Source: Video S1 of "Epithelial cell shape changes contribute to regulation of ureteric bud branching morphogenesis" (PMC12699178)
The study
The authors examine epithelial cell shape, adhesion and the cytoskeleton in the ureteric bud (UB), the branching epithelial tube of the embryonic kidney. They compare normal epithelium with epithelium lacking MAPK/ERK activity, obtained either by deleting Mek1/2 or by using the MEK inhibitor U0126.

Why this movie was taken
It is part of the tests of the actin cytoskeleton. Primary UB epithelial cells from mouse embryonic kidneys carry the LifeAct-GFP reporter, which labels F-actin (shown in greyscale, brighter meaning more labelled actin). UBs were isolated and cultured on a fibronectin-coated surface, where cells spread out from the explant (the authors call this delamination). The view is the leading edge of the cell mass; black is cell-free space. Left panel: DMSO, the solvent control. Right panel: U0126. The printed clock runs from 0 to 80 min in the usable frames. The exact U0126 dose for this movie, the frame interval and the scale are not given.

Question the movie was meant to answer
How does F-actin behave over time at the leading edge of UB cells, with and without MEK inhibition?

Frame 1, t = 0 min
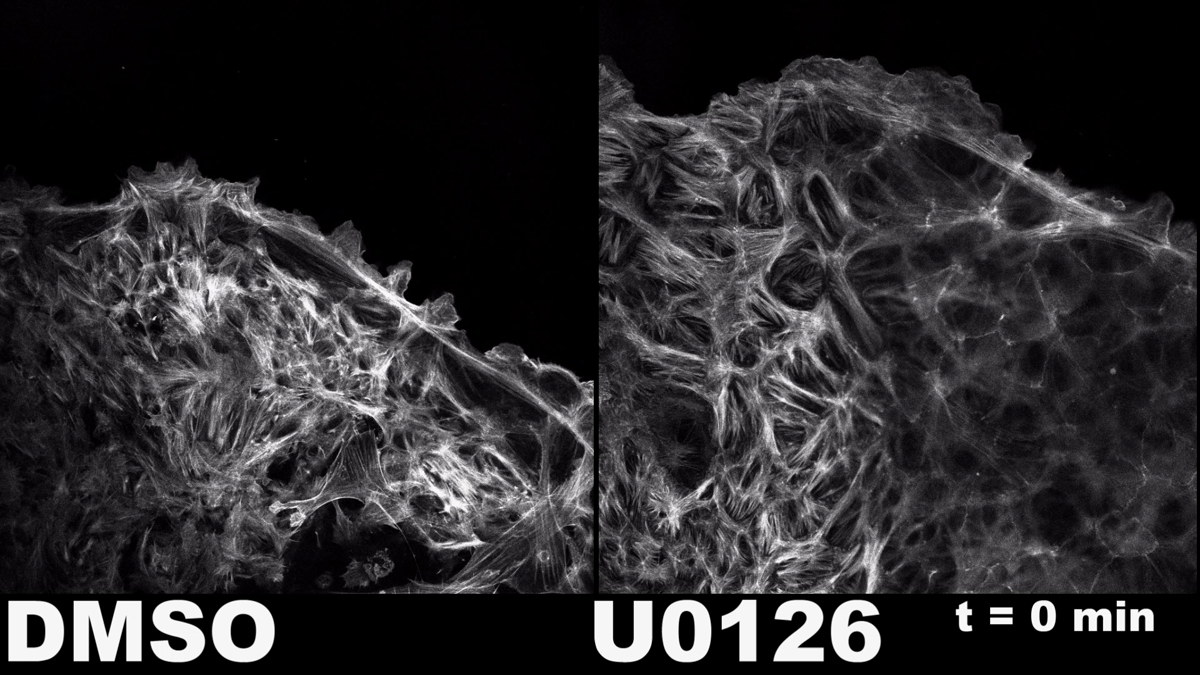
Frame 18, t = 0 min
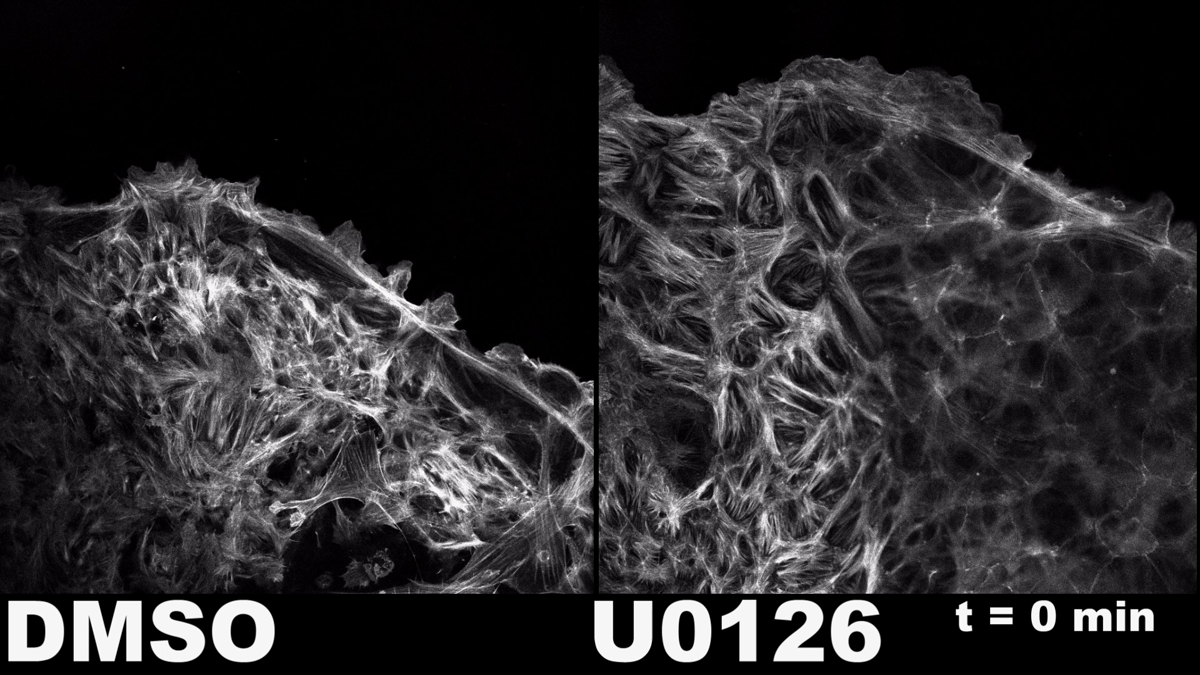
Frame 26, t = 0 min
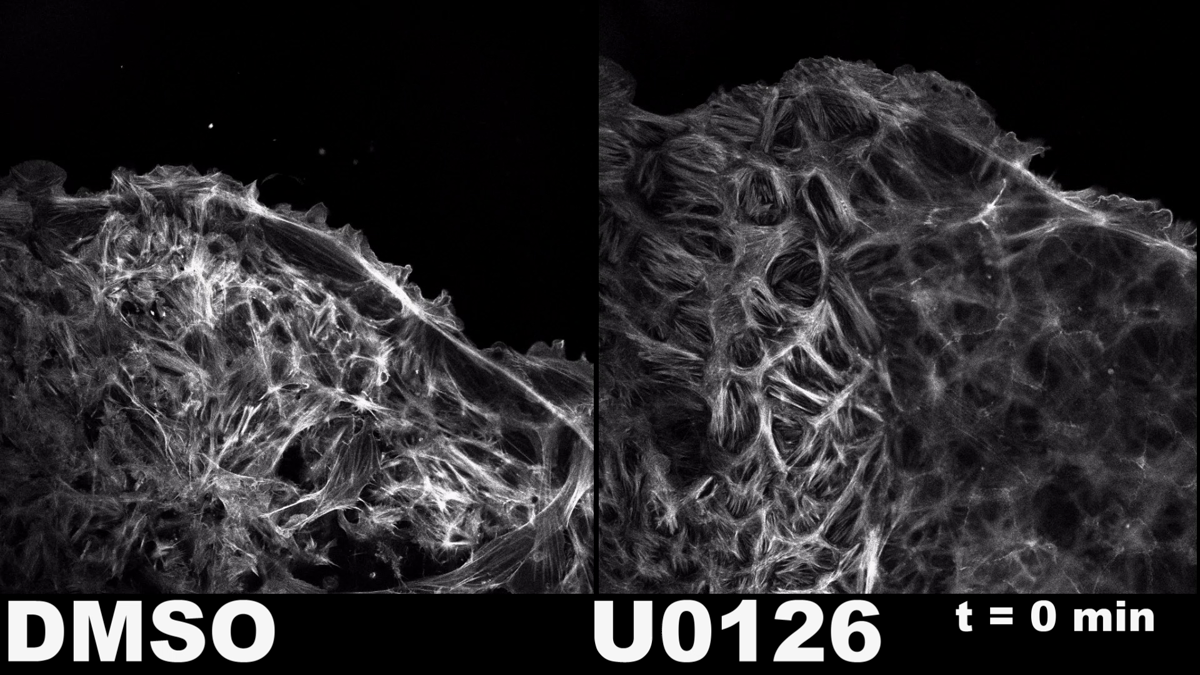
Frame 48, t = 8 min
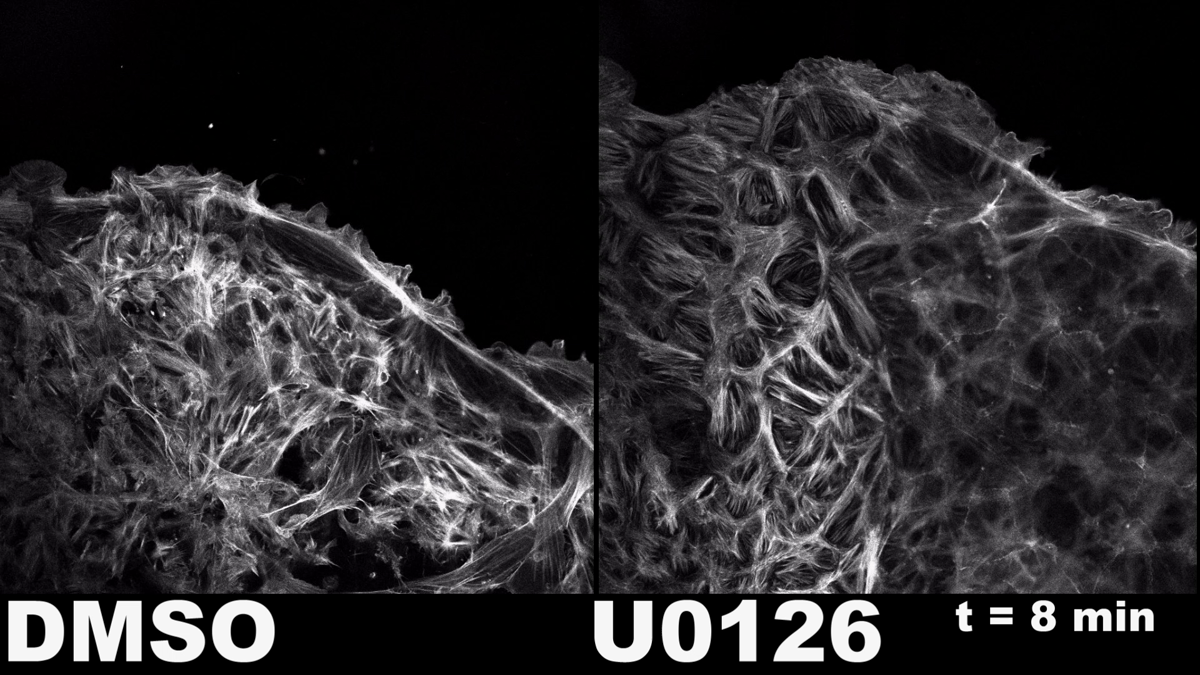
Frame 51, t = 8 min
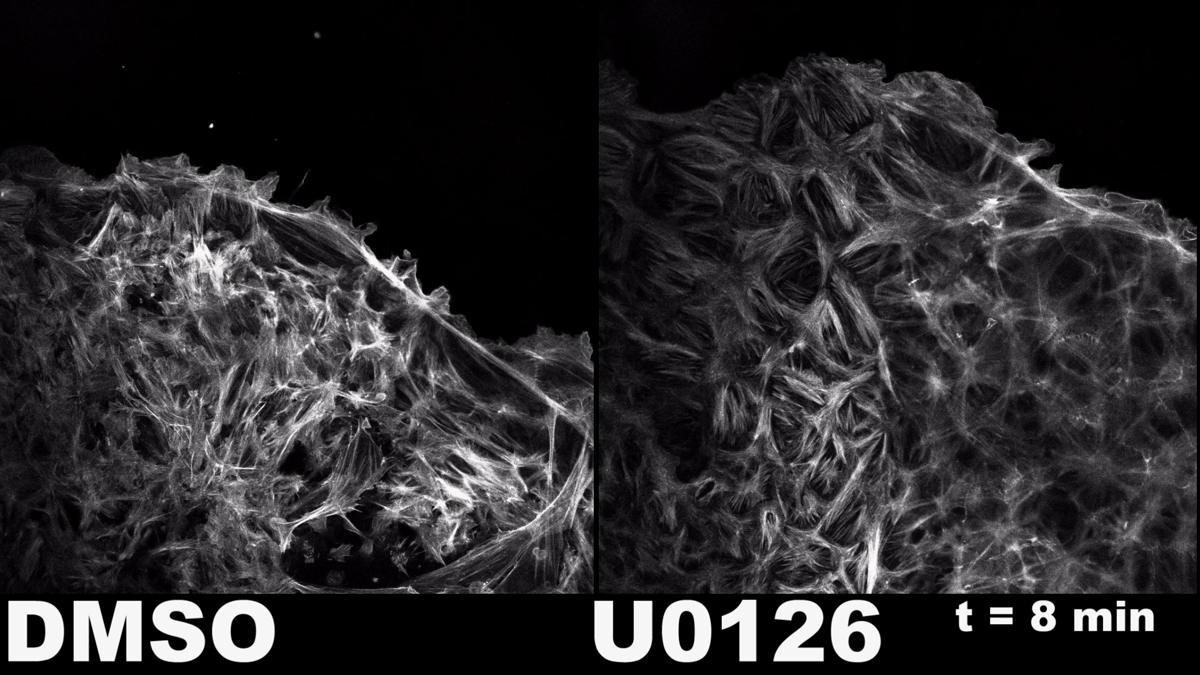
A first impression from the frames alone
MEK-inhibited cells keep protruding but do not turn protrusion into advance. Seen: both fronts change their lamellipodia at every new image, yet the DMSO margin moves outward by about a sixth of the field height while the U0126 margin gains only about a fiftieth, going by the earlier notes. Known: advance needs nascent adhesions to hold the extended lamellipodium, and ERK signalling affects adhesion turnover and protrusion in other epithelia. Inference: without MEK activity the failing step may be consolidation of protrusions, not actin assembly. The two fields begin with different margin shapes and there is one field per condition, so the cause is open.

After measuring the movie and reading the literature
Blocking MEK slows kidney-bud cell sheets
In one filmed pair of cultures, the kidney-bud cell sheet with MEK blocked barely moves outward although its edge still flickers in and out; the source paper already measured the slowing, and this movie cannot show whether the edge fails to hold its protrusions.

The movie cannot show why the inhibited sheet stalls: it has one field per condition, one image about every 8 min, no adhesion marker and no washout. It does show that it stalls. Twelve real images per panel underlie the 290 frames. The DMSO front gains 89 px, 15% of the field height, moving outward in 11 of 11 steps and in 8 of 8 column blocks. The U0126 front gains 10 px, 1.8%, with 8 of 11 steps positive and 7 of 8 blocks nearly still. Fixed debris rules out stage drift in DMSO but none exists to test U0126.

Both margins change shape at every new image. Do the inhibited cells protrude normally but fail to hold the gain? Freshly gained area is still occupied one step later in 91% of cases in DMSO and 64% in U0126, and loss is larger in U0126 in 9 of 11 steps. These counts favour the first reader. But an advancing sheet overruns its own protrusions: adding the DMSO advance to the U0126 outlines brings retention to 98% or more. With each sheet's mean advance removed, retention is 68% and 55% with overlapping intervals; with local advance removed, a gap of about 0.1 remains at one step and none at two or three. This correction treats advance and kept protrusion as separate, which they may not be, so consolidation is neither shown nor excluded.

Other measurements fit a wider slowing. Gross extension is lower in U0126 in 11 of 11 steps. Cells 30-100 px behind the margin move more slowly in 11 of 11 steps; deeper inside the difference holds too, but it weakens when only the best-matched patches are used. One large U0126 flap extends and stays.

The source paper already reports and plots the slowing, in 17 and 5 areas (Fig. 11I-J). Its Fig. 10 shows higher traction in primary mutant cells and more MYH9, pointing to sheets held too firmly as much as to weak anchoring. The same laboratory's knockout study found slow delamination, poor spreading and strong focal adhesions. In Cos7 cells MEK or RSK inhibition leaves ruffling with little lamella expansion and halves protrusion and retraction speed. So the observation is right and already published as a speed difference; only an unresolved retention gap is left over. Fast LifeAct/paxillin imaging of several explants, analysed relative to the moving sheet, is the test needed.

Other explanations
1. Selective consolidation failure with normal protrusion. For: lab-frame retention 64% vs 91%; larger loss in 9 of 11 steps; one-step residual gap; MEK loss changes paxillin and focal adhesions in UB cells. Against: gross gain also lower in 11 of 11 steps; edge-height step fluctuation after detrending is about half (SD 6.5 vs 12.2 px); the single large flap is kept; delaminated primary Mek-deficient cells pull harder on the substrate, about 1040 vs 600 Pa (Fig. 10E), which does not suggest absent adhesion. About 0.15.
2. Reduced protrusion power or actin assembly (the authors' wording). For: lower gross gain and halved fluctuation; MEK or RSK inhibition halves protrusion and retraction velocity in Cos7. Against: area-based comoving gain is only 2.0 vs 3.0 px with overlapping intervals; LifeAct brightness does not measure assembly. Can contribute to the best explanation; alone about 0.25.
3. Over-strong adhesion or contractility holding the sheet back. For: higher traction and higher MYH9 at the cytoplasm edge (Fig. 10E,F), strong focal adhesions in mutants. Against: ppMLC unchanged (Fig. 10J); untested in this movie. It is a possible cause of the general slowing, not exclusive.
4. Field difference (margin shape, density, weaker actin texture at right of U0126). One field each; the authors' replicates argue against it for speed (0.1), not for edge details.
5. Stage drift: excluded in DMSO; in U0126 it could alter only the small residual motion.

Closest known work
Nearest: PMC12699178 (source, opened): same slowing, same assay, more replicates. What is left as new is only an 8-min gain/loss and retention count in one field each, with no settled meaning.
PMC3945187 (opened; same tissue, Mek1/2 double knockout): slower delamination in 7/7 mutant UBs, cells tightly packed and poorly spread with strong focal adhesions; U0126 lowers pSer83-paxillin; proposes that MAPK supports adhesion dynamics. Same: the adhesion idea for UB motility. Differs: no live edge data, and adhesions appear stronger, not absent.
PMC6635457 (opened): MEK inhibition slows migration; in Cos7 protrusion and retraction velocities fall about 50%, persistence of protrusions changes little, and the ruffling edge shows minimal lamella expansion. Same: residual ruffling without expansion. Differs: single cells, fast imaging.
PMC3820245 (title and opening only): ERK and PI3K in Xenopus wound actin; a lead, not tested.

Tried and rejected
Lab-frame retention as proof of poor consolidation: rejected, it depends on advance. Global advance correction as the only correction: repeated with local windows of 150 and 60 px; one-step gap about 0.11 remains, two- and three-step gaps at most 0.03. DMSO stage drift: rejected by debris. Threshold dependence: rejected. Saturation or strong bleaching: rejected. Tracking-quality bias: deep DMSO patches match poorly; conclusion holds in 11 of 11 steps near the edge at score >=0.5, weaker deep inside at >=0.7. Intensity profile behind the edge as lamellipodium depth: not usable. A remembered paper id on ERK and WAVE2 was not in the open collection and is not used.

